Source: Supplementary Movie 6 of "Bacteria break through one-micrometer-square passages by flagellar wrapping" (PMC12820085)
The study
The authors film several bacterial species in a quasi-one-dimensional device (Q-1D), a PDMS chip with straight, parallel channels about 1 µm wide and deep, meant to mimic the narrow gut passage that a stinkbug symbiont must cross. A drop of cell suspension in viscous methylcellulose solution (about 0.4%) is covered with the chip, so cells are trapped in the channels at random positions; they do not enter from the channel ends.

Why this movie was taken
It is one of a set comparing species in the device. This one shows Vibrio fischeri, the luminescent symbiont of the Hawaiian bobtail squid, which has polar flagella. Phase contrast, 20× objective, one panel, no fluorescent marker; flagella are not labelled. Channels run horizontally. Field 300 × 300 µm. The printed clock runs from 0.0 to 24.8 s, about 0.2 s per frame. No genotype or treatment is stated.

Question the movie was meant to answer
Do V. fischeri cells move in these channels and, if so, how?

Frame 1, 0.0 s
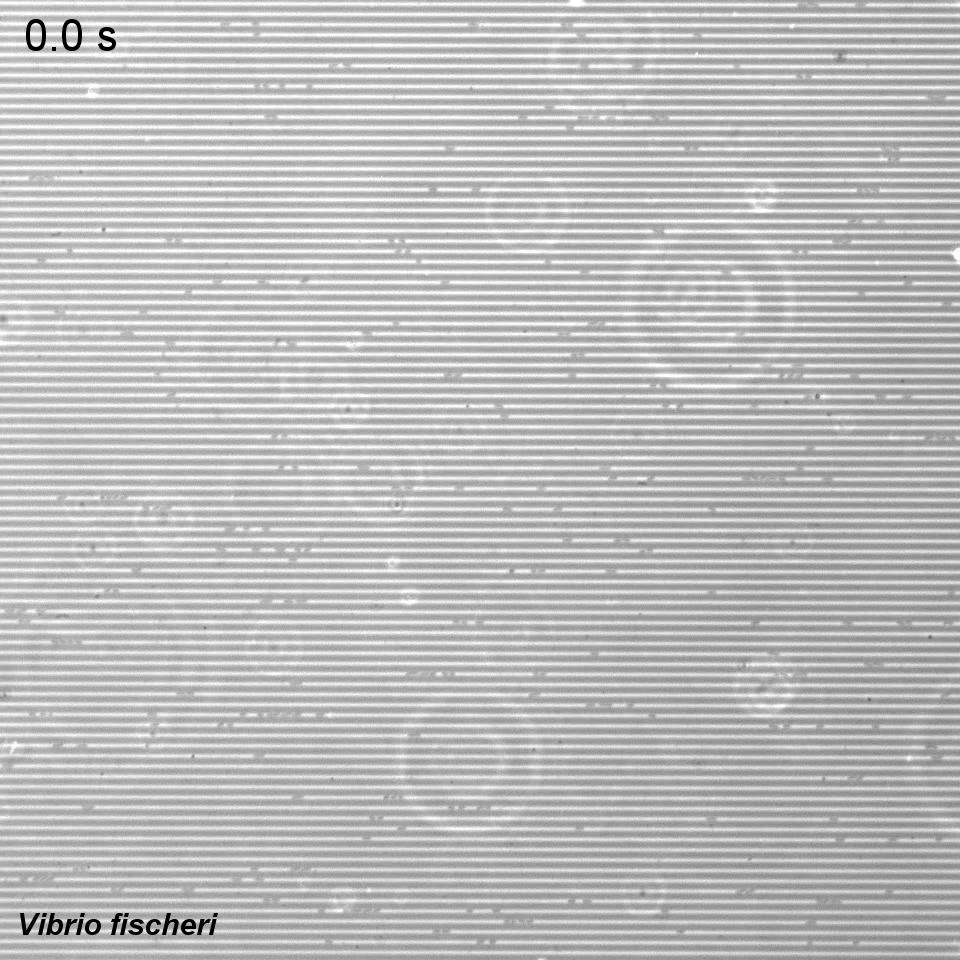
Vibrio fischeri is a rod-shaped bacterium that swims with a tuft of sheathed flagella at one pole, each turned by a rotary motor that in Vibrio polar flagella is driven by sodium ions. In open liquid the rotating helical filaments push the cell, and reversing the motors can make them pull or, in several polar-tufted bacteria, wrap around the body. In the squid, the symbiont must swim through pores and narrow ducts to reach the light organ crypts, so performance in tight spaces matters to its biology.

Here the channels are about as wide as a cell, leaving little room for a flagellar bundle beside the body, and the walls and methylcellulose add drag. The test is whether the motors still produce net travel, and whether cells can reverse when they cannot turn around.

At the start, the cells, dark in phase contrast and roughly 2–3 µm long, lie along the channel axis, scattered across many channels. Many are single or paired, while others form short files, which could be chance trapping, recent division or cells queued behind one another. Cells in one file probably cannot pass easily. One frame cannot show who is swimming, and the unlabelled flagella leave the propulsion mode unseen.

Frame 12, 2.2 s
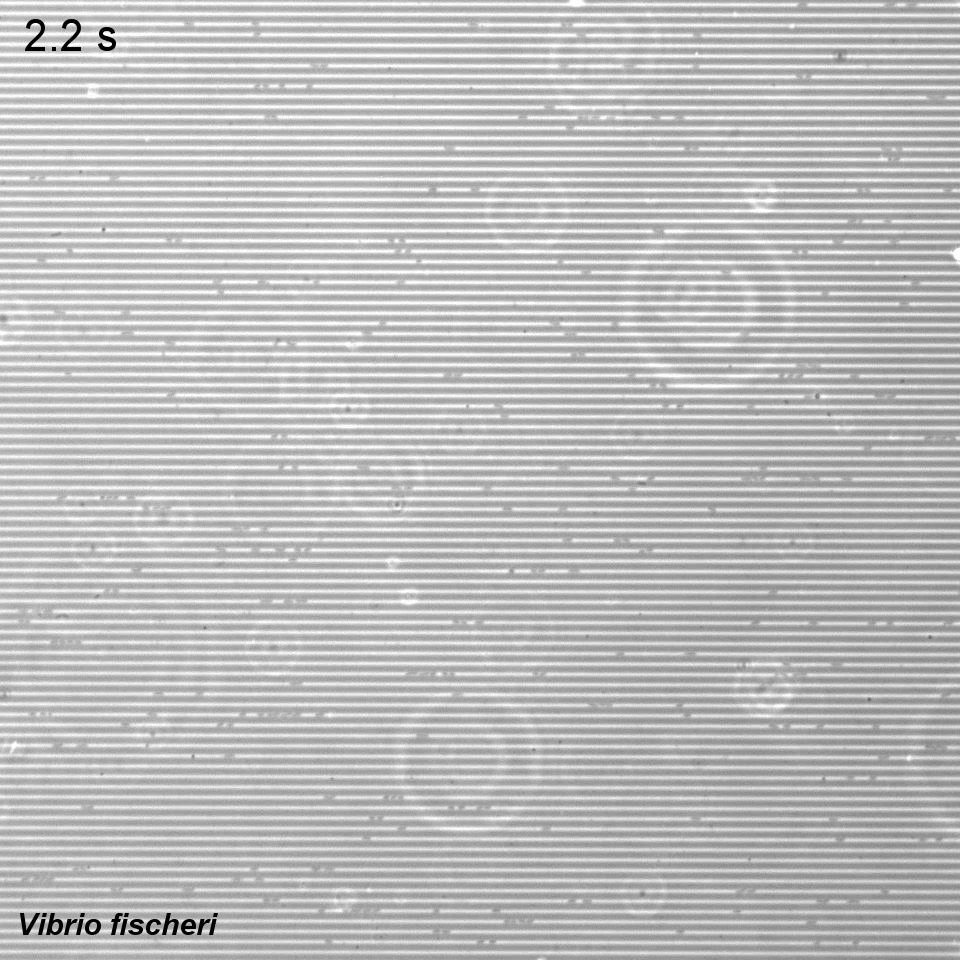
About a third of the V. fischeri cells are swimming, and they reverse again and again, so their motors give net thrust in both directions in this confinement. Within 2.2 s, single cells in some 30 channels swim one way, turn within about 0.2–0.4 s and swim back. In the channel just above the right-side file, one cell runs 11 µm, turns at 0.8 s with no neighbour near it, and comes back about 20 µm at roughly 15 µm/s. Above mid-field another covers nearly 30 µm in 1.4 s (about 20 µm/s) and turns, and a pair near the top goes 14 µm one way and most of the way back.

The channel leaves little room to turn around and the flagella sit at one pole, so a change in motor direction is the simplest cause, although the flagella are unseen. Bulk flow and diffusion are unlikely: neighbours move in opposite directions at steady speeds.

Two cells at the free end of the right-side file leave from about 1.2 s and swim some 10 µm out while the rest stay put. The other two-thirds of the cells, including the longest file, do not move. They may be wedged, adhering or unpowered. Swimmers do not get past them, so each stationary cell acts as a plug.

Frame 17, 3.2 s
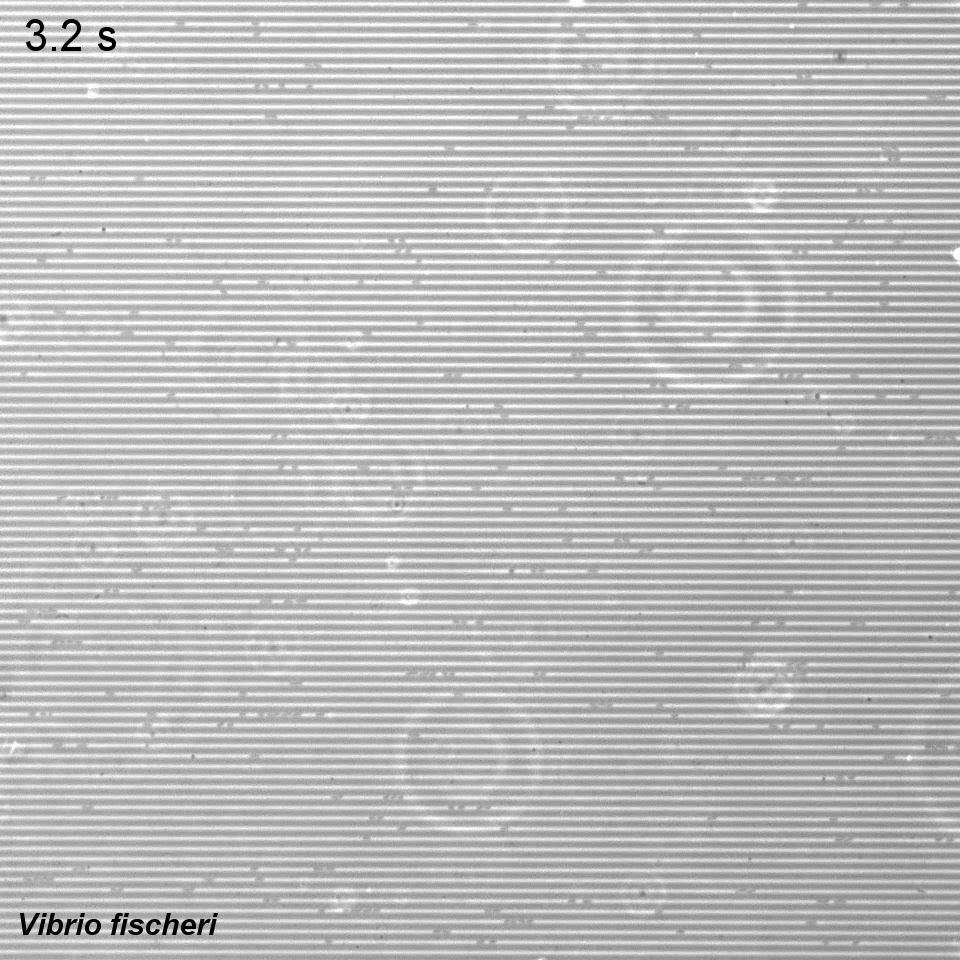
The two V. fischeri cells that left the right-side file turn round and swim back to it, so a file can both lose and regain the same swimmers. They are farthest out, some 13 µm from the fixed end, at about 2.4 s, and by 3.2 s have returned about 10 µm, leaving only a small gap. A third cell farther along the channel turns at about the same time and follows them in, covering about 12 µm in 0.8 s. The fixed end does not shift.

The order of cells along the channel is kept, as expected where cells cannot pass, so these three can be followed as individuals. Near-simultaneous turning could be chance or contact, since the outer cell came close to the pair; the movie does not separate these.

Cells with no neighbour also turn. A few channels above, one ends a 15 µm run at 3.0 s and heads back, and another above mid-field turns after about 18 µm. Crowding is therefore not needed for a reversal. The longest file stays put.

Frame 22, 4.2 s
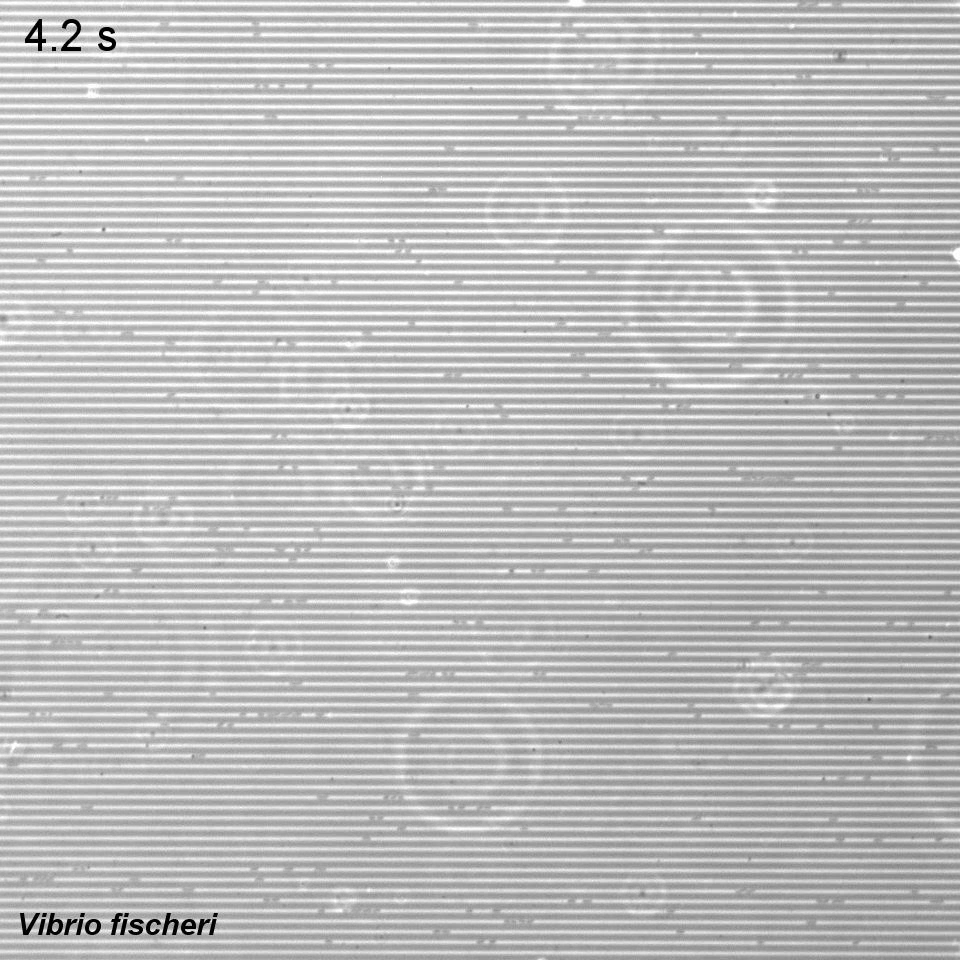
Returning V. fischeri swimmers press up behind the fixed end of the right-side file: the returning pair and the third cell close up and the file shortens from about 22 to 16 µm by 4.0 s. Its blocked end stays in place, so several cells pushing together do not dislodge it. The followers' motors may be stalled under this load, but unlabelled flagella cannot show that.

In the channel just above, free swimmers show that reversal needs no obstacle. One cell turns at 3.6 s after an uninterrupted run of about 41 µm (15 µm/s) and is already several micrometres back by 4.2 s. In the same channel nearer mid-field, another finishes a run of nearly 65 µm some 20 µm short of the nearest stationary cell, so contact did not stop it.

Runs therefore vary greatly in length, from a few to tens of micrometres, while turning takes no more than a few tenths of a second. That fits motors that switch at irregular times better than cells stopped by the walls. The longest file does not move.

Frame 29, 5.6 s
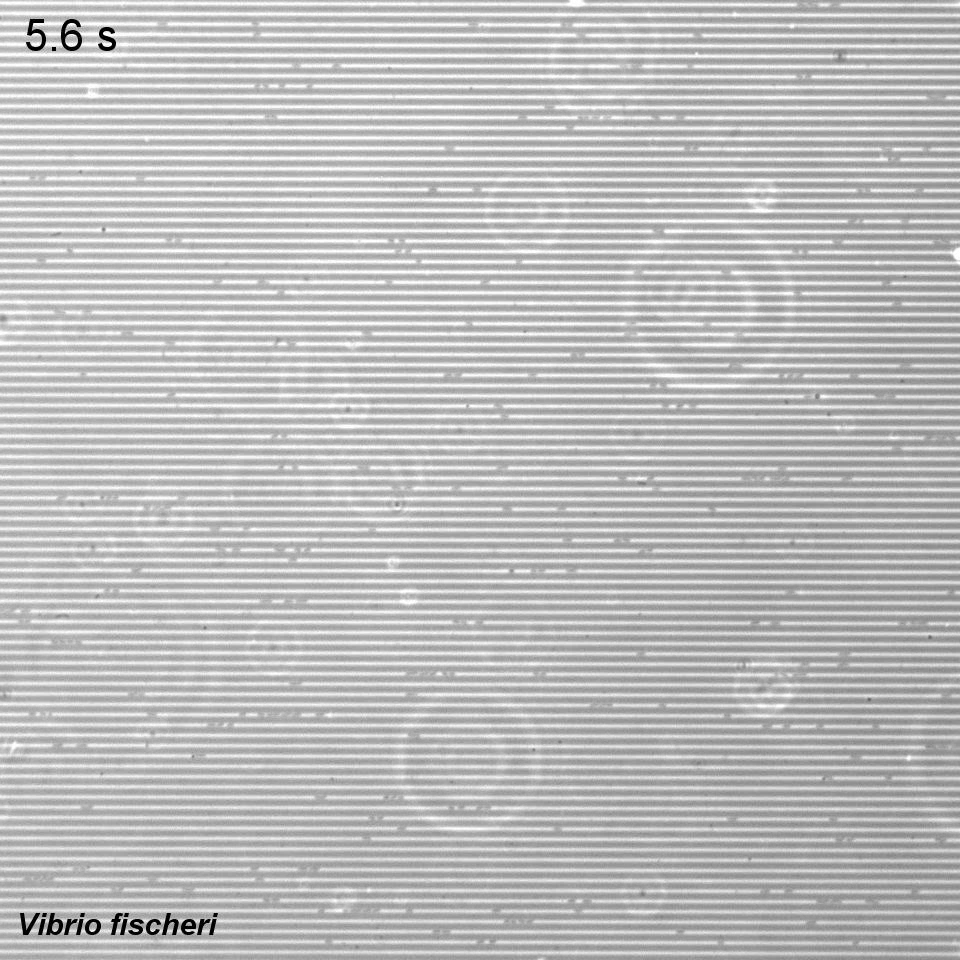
The outermost V. fischeri cell of the packed right-side file turns round almost on contact and swims away, about 15 µm in 1.2 s. Because cells keep their order in the channel and it can be followed frame by frame, this is the same third cell that arrived last: it backed out the way it came. The pair behind it loosens by a few micrometres, closes up by 5.2 s and is starting to part again at 5.6 s, while the fixed end does not move. If a blocked leader had come free, the followers would have advanced instead.

To the upper right of mid-field, another cell leaves a fixed obstacle at roughly 33 µm/s, covers about 50 µm, turns near 5.3 s in open channel and starts back. The fastest swimmers are thus still quick in channels as wide as themselves.

Near the top, one cell of a close pair swims off by about 12 µm and turns back toward its partner, so parting is not a one-way escape. The longest file remains immobile: open space alone does not free its cells.

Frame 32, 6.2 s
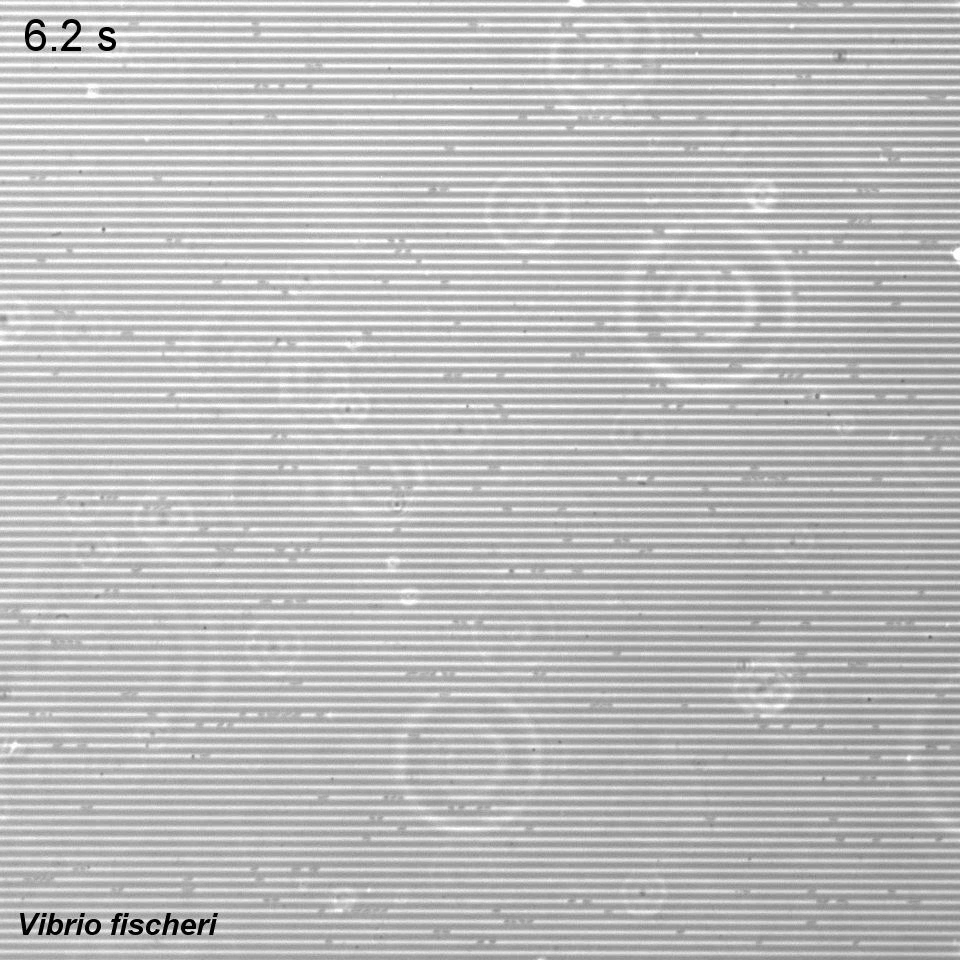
The V. fischeri cell that backed out of the right-side file keeps swimming away at a steady 16 µm/s, about another 10 µm in 0.6 s. A recoil from crowding should die away within a few cell lengths, so its motors must be driving it outward. The same cell swam into the file two seconds earlier, so it has reversed its thrust. The pair it left closes up against the fixed end again.

A little above, one cell of a close trio leaves its two stationary companions and swims about 14 µm. It has made similar out-and-back trips earlier, resting against its neighbours for about a second at most in between. Such stops at a blocked neighbour probably last until the motors next switch.

Reversals also continue away from neighbours, more than 20 of them across the field in this short interval. The longest file stays fixed, so immobile and active cells are distinct groups over these seconds.

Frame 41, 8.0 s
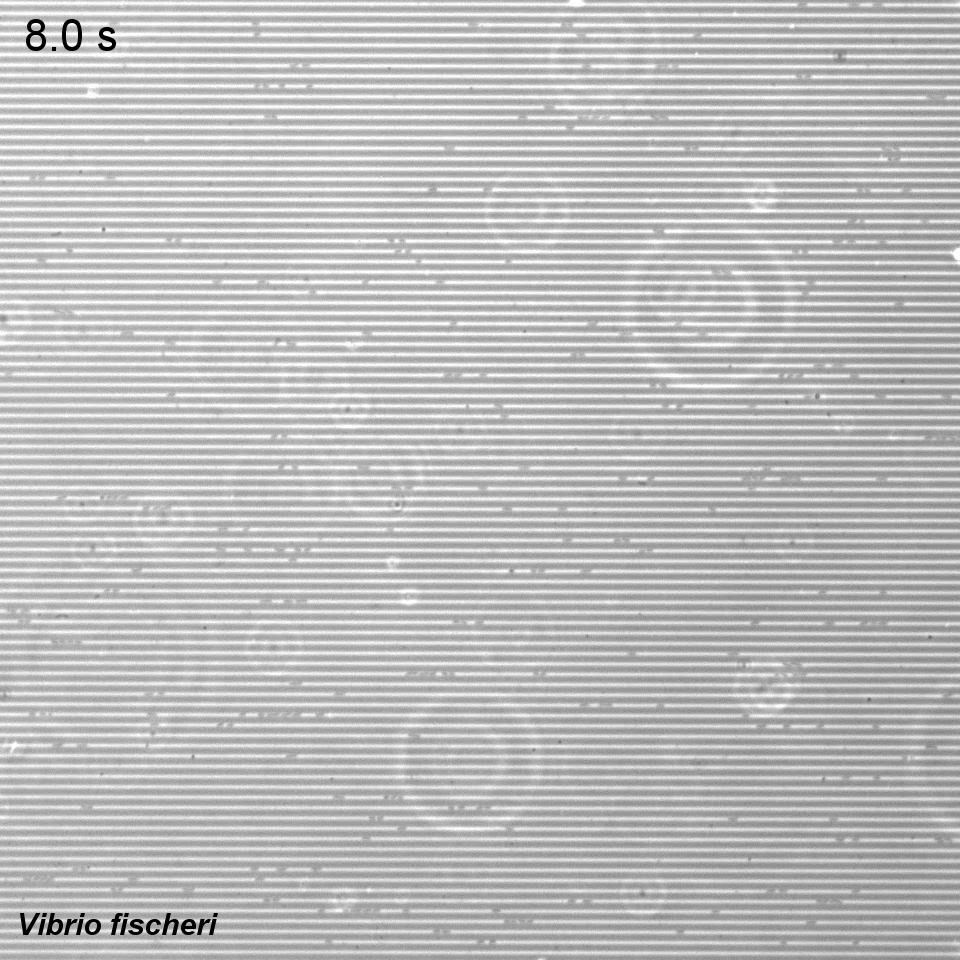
The V. fischeri cell that left the right-side file now reverses three times in open channel. It turns at about 6.6 s, swims some 8 µm back toward the file, turns again near 7.2 s, returns almost to where it was, and is heading inward once more at 8.0 s. No neighbour is near enough to push or stop it. With its small net shift, this activity shows that a cell can keep swimming hard and still go almost nowhere.

The pair at the file's free end also moves in and out: it loosens by 2–4 µm, is compact at 7.2 s, and has drawn about 5 µm away by 8.0 s, while the fixed end stays still. Passive recoil should not re-form the pack, so changes of thrust are the better explanation.

Near mid-field another cell swims about 20 µm up to a stationary pair, rests against it only briefly and starts away again by 8.0 s. Blocking thus stops a cell until its next reversal rather than trapping it. The longest file stays fixed.

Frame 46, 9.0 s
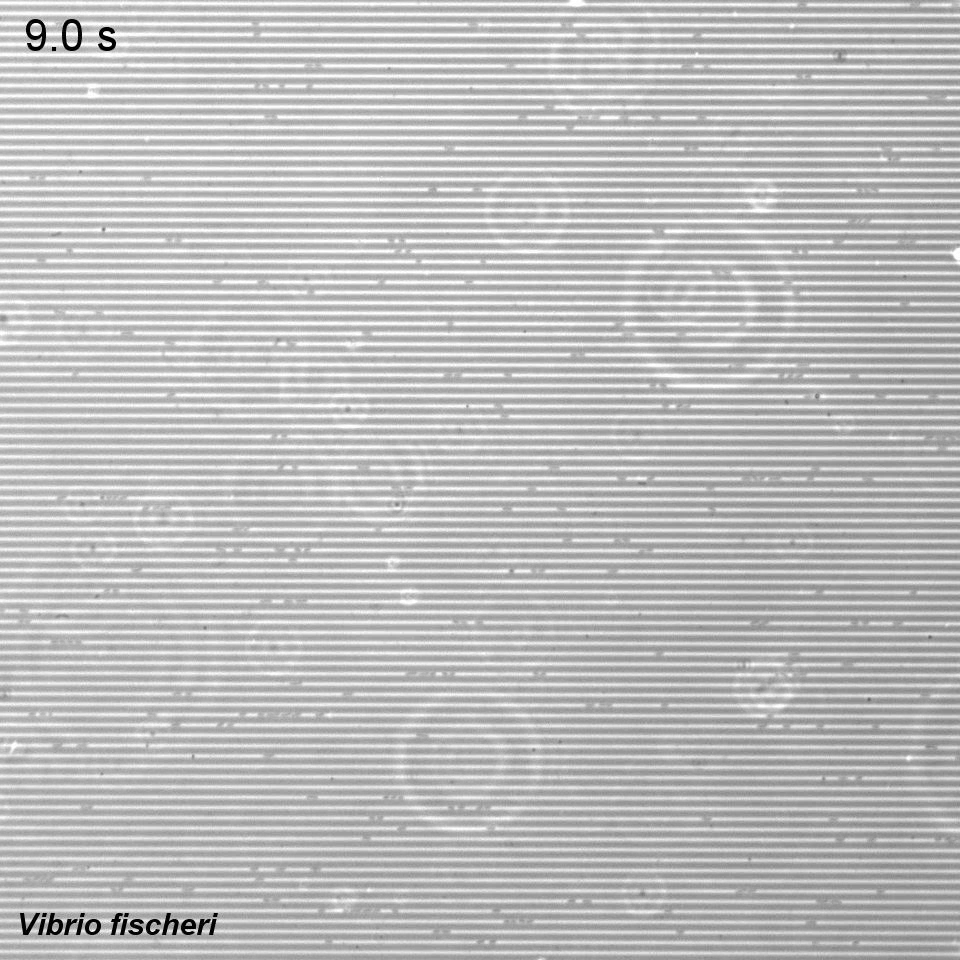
The two V. fischeri cells that had moved as a pair beside the right-side file now act separately, so neighbours set their thrust independently. They draw out together to about 8 µm from the fixed end by 8.4 s. Then the inner one turns and swims back to the file while the outer one goes on a few micrometres farther, opening a gap between them by 9.0 s. One shared push or flow along the channel could not send them opposite ways.

The roaming cell beyond them swims about 6 µm toward the file by 8.4 s and then only creeps for about half a second. No neighbour touches it, so slowing can come from the cell itself or the local wall, not only from queuing.

In the channel just above, a cell swims steadily outward at about 12 µm/s throughout, in the opposite direction to the roaming cell, so local flow across channels is also unlikely. The longest file stays put, and running, slowing and immobility coexist within a few channels.

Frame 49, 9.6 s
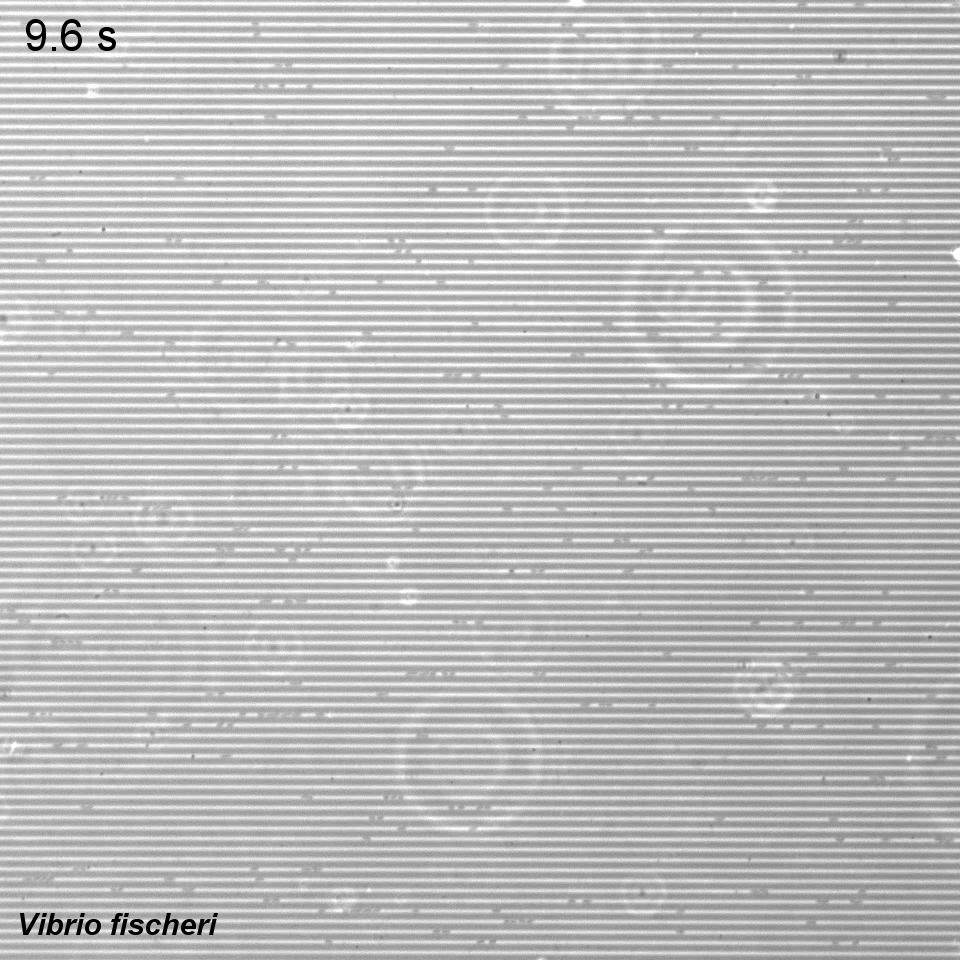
The fastest V. fischeri swimmers reach about 30 µm/s here and lose little time until a neighbour blocks them. In the upper right, two mobile cells run up to a stationary one, covering about 12 µm in 0.4 s, and are packed against it by 9.6 s. Two channels above, another cell leaves its own stationary neighbours in the opposite direction at a similar speed. High speed is thus available both toward and away from an obstacle.

At the right-side file, the roaming cell turns again and swims about 7 µm away, while the outer cell of the former pair turns and comes about 4 µm inward. These two face each other across open liquid in one channel and move opposite ways, which shared flow cannot produce, and nothing lies close enough to the roaming cell to push it. Its repeated switching is therefore well supported.

The longest file remains fixed.

